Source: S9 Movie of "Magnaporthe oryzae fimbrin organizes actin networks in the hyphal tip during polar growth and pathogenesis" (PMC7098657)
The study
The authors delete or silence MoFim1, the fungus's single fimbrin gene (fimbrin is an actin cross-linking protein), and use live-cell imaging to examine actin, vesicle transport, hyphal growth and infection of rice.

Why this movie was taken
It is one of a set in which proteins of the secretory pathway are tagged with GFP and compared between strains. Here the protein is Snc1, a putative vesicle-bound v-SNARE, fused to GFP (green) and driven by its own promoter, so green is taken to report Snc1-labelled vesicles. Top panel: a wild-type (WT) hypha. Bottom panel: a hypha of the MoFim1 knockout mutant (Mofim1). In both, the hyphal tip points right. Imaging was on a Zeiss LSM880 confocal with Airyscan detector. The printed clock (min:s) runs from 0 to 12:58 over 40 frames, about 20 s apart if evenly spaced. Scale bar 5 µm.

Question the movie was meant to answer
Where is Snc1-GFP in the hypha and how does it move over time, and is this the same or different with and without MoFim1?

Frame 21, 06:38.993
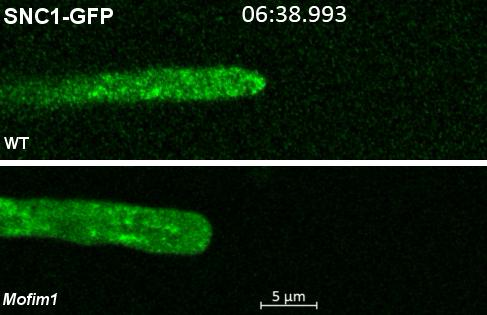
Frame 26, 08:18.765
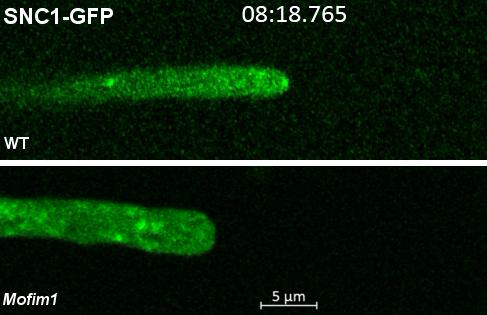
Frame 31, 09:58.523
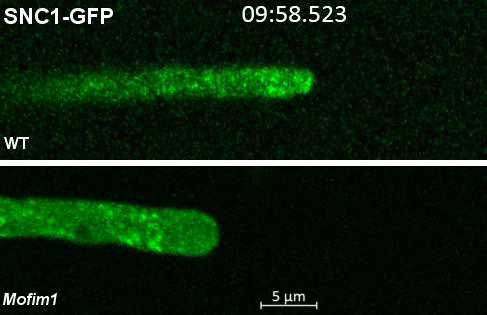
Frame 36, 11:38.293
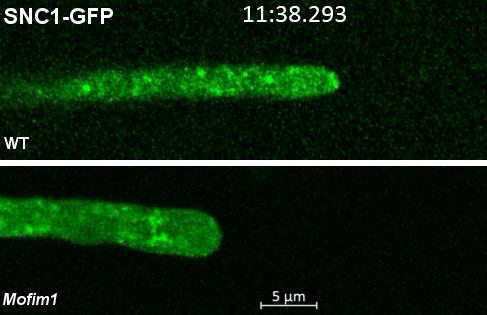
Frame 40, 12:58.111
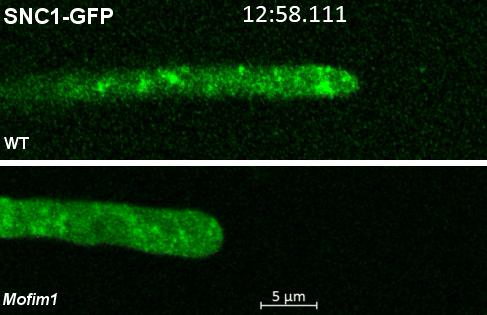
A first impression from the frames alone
A smooth apical zone appears late, and large Snc1 bodies mostly stop at its rear edge. Frames: in the first 6 min, large Snc1 bodies enter the last 1-3 µm. From about 8:18 most strands and puncta end 4-5 µm short of the apex (clear at 8:58, 9:18, 9:58 and 11:38), leaving an evenly labelled zone with a fairly abrupt rear edge. It is not absolute: one body reaches about 3 µm at 11:18 and a small punctum about 1 µm at the end. So the mutant appears to change state during the movie rather than having one constant defect. Inference: an organelle-excluding zone may have formed, such as a disordered actin mesh or dense small vesicles below resolution, or tracks may have withdrawn from the apex. A mesh that passes small vesicles but holds back large membranes would fit. Slow growth or light stress are alternatives.

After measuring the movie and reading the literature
Tip region clears of large bodies, then refills
In the one filmed fungal filament lacking the actin cross-linker fimbrin, large Snc1-labelled membrane bodies sat within 4 micrometres of the tip for about 7 minutes, were nearly absent there for about 3 minutes, and then began to come forward again, which could be chance movement of a few bodies.

A hypha grows by sending secretory membrane to its tip. The paper says that without fimbrin, Snc1 vesicles gather behind the tip and go no further. The first reader saw a change within the movie: large bodies near the tip early, a smooth zone late.

Against a strong reading first. There is one mutant hypha and one clearing, involving about two body groups. No actin channel or volume data exist. A simple model in which body presence merely persists from frame to frame produces clear runs as long as this one in 28-72% of simulations, depending on threshold. At the loosest setting there the longest fully clear run is only two frames. Chance is not excluded.

What is seen is still definite. A body lay within 4 µm of the apex in 18 of 20 early frames, in 1 of 9 frames from 7:39 to 10:18, and in 6 of the last 8. Body area in that region fell and partly recovered in all 12 detection settings. The smooth zone is thus a pause of about three minutes, not a state lasting to the end; faint dots remain in it. In two of three settings no stretch further back stayed clear as long, though one about 10 µm back managed six frames. Bleaching was slight and edge sharpness showed no trend.

The zone is no brighter than other body-free cytoplasm, which speaks against packed small vesicles. Growth roughly doubled at frames 15-24, then fell. That recalls the bouts the paper describes, where tip actin forms during growth and disperses as growth slows. But growth was equally slow early on, while a body sat near the tip; the tip broadened rather than sharpened; same-time correlations are not significant; and the strong lagged one was picked from seven lags around a single pulse. I put a few bodies moving by chance at about 45% and a lapse in actin-based transport at about 35%. An actin mesh has a precedent, in which F-actin keeps ER out of Aspergillus tips, but bodies return within minutes and it stays near 8%.

Fig 8A shows the same hypha, with the clear zone at 09:38 and bodies nearer the tip at 04:39 and 12:58. The paper neither plots this nor, in the passages read, mentions the change. Four other movies carry no Snc1, so repetition is untested.

Verdict: a real, brief episode in one hypha, cause unknown. It shows that in this hypha large bodies did come within 4 µm of the tip. Snc1 with Lifeact, imaged in volume in many mutant hyphae, would settle the rest.

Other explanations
1. The clearing follows a lapse in apical actin (Spitzenkörper focus and cables) after a growth spurt. About 35%. For: the paper reports intermittent Spitzenkörper actin in Mofim1, growth about 0.68 µm/min with it, then about 0.1 µm/min and tip expansion when it disperses; here growth doubles at frames 15-24, falls, and the tip is broader; speed precedes low apical body area by 10 frames (r=-0.67, nominal p about 0.00; -0.61, p=0.04 at 12). Against: that lag was the best of 7 tried, from one pulse and one episode; at zero lag the relation is reversed in sign and not significant (r=+0.56 with area, p=0.79); front distance against speed r=-0.28, p=0.41; growth was equally slow in frames 1-14 with a body near the tip; bodies re-enter when growth is slowest; the tip here broadened during the pulse, where the paper's tips became pointed.
2. Organelle-excluding actin mesh, as proposed. About 8%. For: fairly straight rear edge; F-actin keeps ER out of the Aspergillus tip dome. Against: bodies re-enter within minutes; fimbrin is absent; no actin channel.
3. Dense unresolved vesicles fill the zone. About 2%. Brightness and fine-grain noise match body-free cytoplasm; apical haze falls.
4. Tip outgrows stationary bodies: contributes about 1.1 µm in frames 15-24, but the second group advances in the lab frame before stopping (a check kymograph).
5. Light stress: about 5%, untestable; could underlie the first two.
6. Bleaching, focus or display: about 5% as sole cause. Median falls only about 10%, local-background thresholds agree, edge sharpness has no trend.

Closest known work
Nearest: PMC7098657 (source; passages and figures opened). Same hypha; reports subapical Snc1 aggregates failing to reach the tip and, separately, intermittent apical actin and growth. Left as new: only that, in this 1 hypha, body access to the front 4 µm varied in time (18/20, 1/9, 6/8 frames).
PMC3691152 (passages opened): Aspergillus ER is kept out of the apical dome and enters after latrunculin B; actin collar proposed as barrier. Differs: organelle, species, fimbrin intact, not described as episodic.
PMC12704382 (passages opened): Botrytis vesicle clusters, Spitzenkörper or crescent, linked to elongation rate, pulses of about 45 s. Differs: small vesicles in normal apices.
PMC8092280 (passages opened): Neurospora tips stopping in narrow channels lose the Spitzenkörper signal, which disperses. Differs: confinement, other cargo.
PMC10803693 (passages opened): Mofim1 lacks stable Spitzenkörper actin; no hit for Snc1.
PMC3237463 (passages opened): myosin V at the Aspergillus apex; no body-free zone in the passages read.

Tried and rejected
Dense-vesicle zone: rejected on brightness and texture. Bleaching/threshold artefact as sole cause: unlikely. Same-time growth coupling: not significant. Lagged growth coupling: r=-0.67 at 10 frames, but best of 7 lags and one event, so not claimed. Non-random clear run: passes shuffling at 1.4x and 1.5x but fails a memory model in all 3 settings tested, and fails shuffling too at 1.3x; my earlier statement that the gap is unmatched elsewhere in the hypha is narrowed accordingly. WT control: detector failed on noise, not used. Eight literature searches found no report of this event.

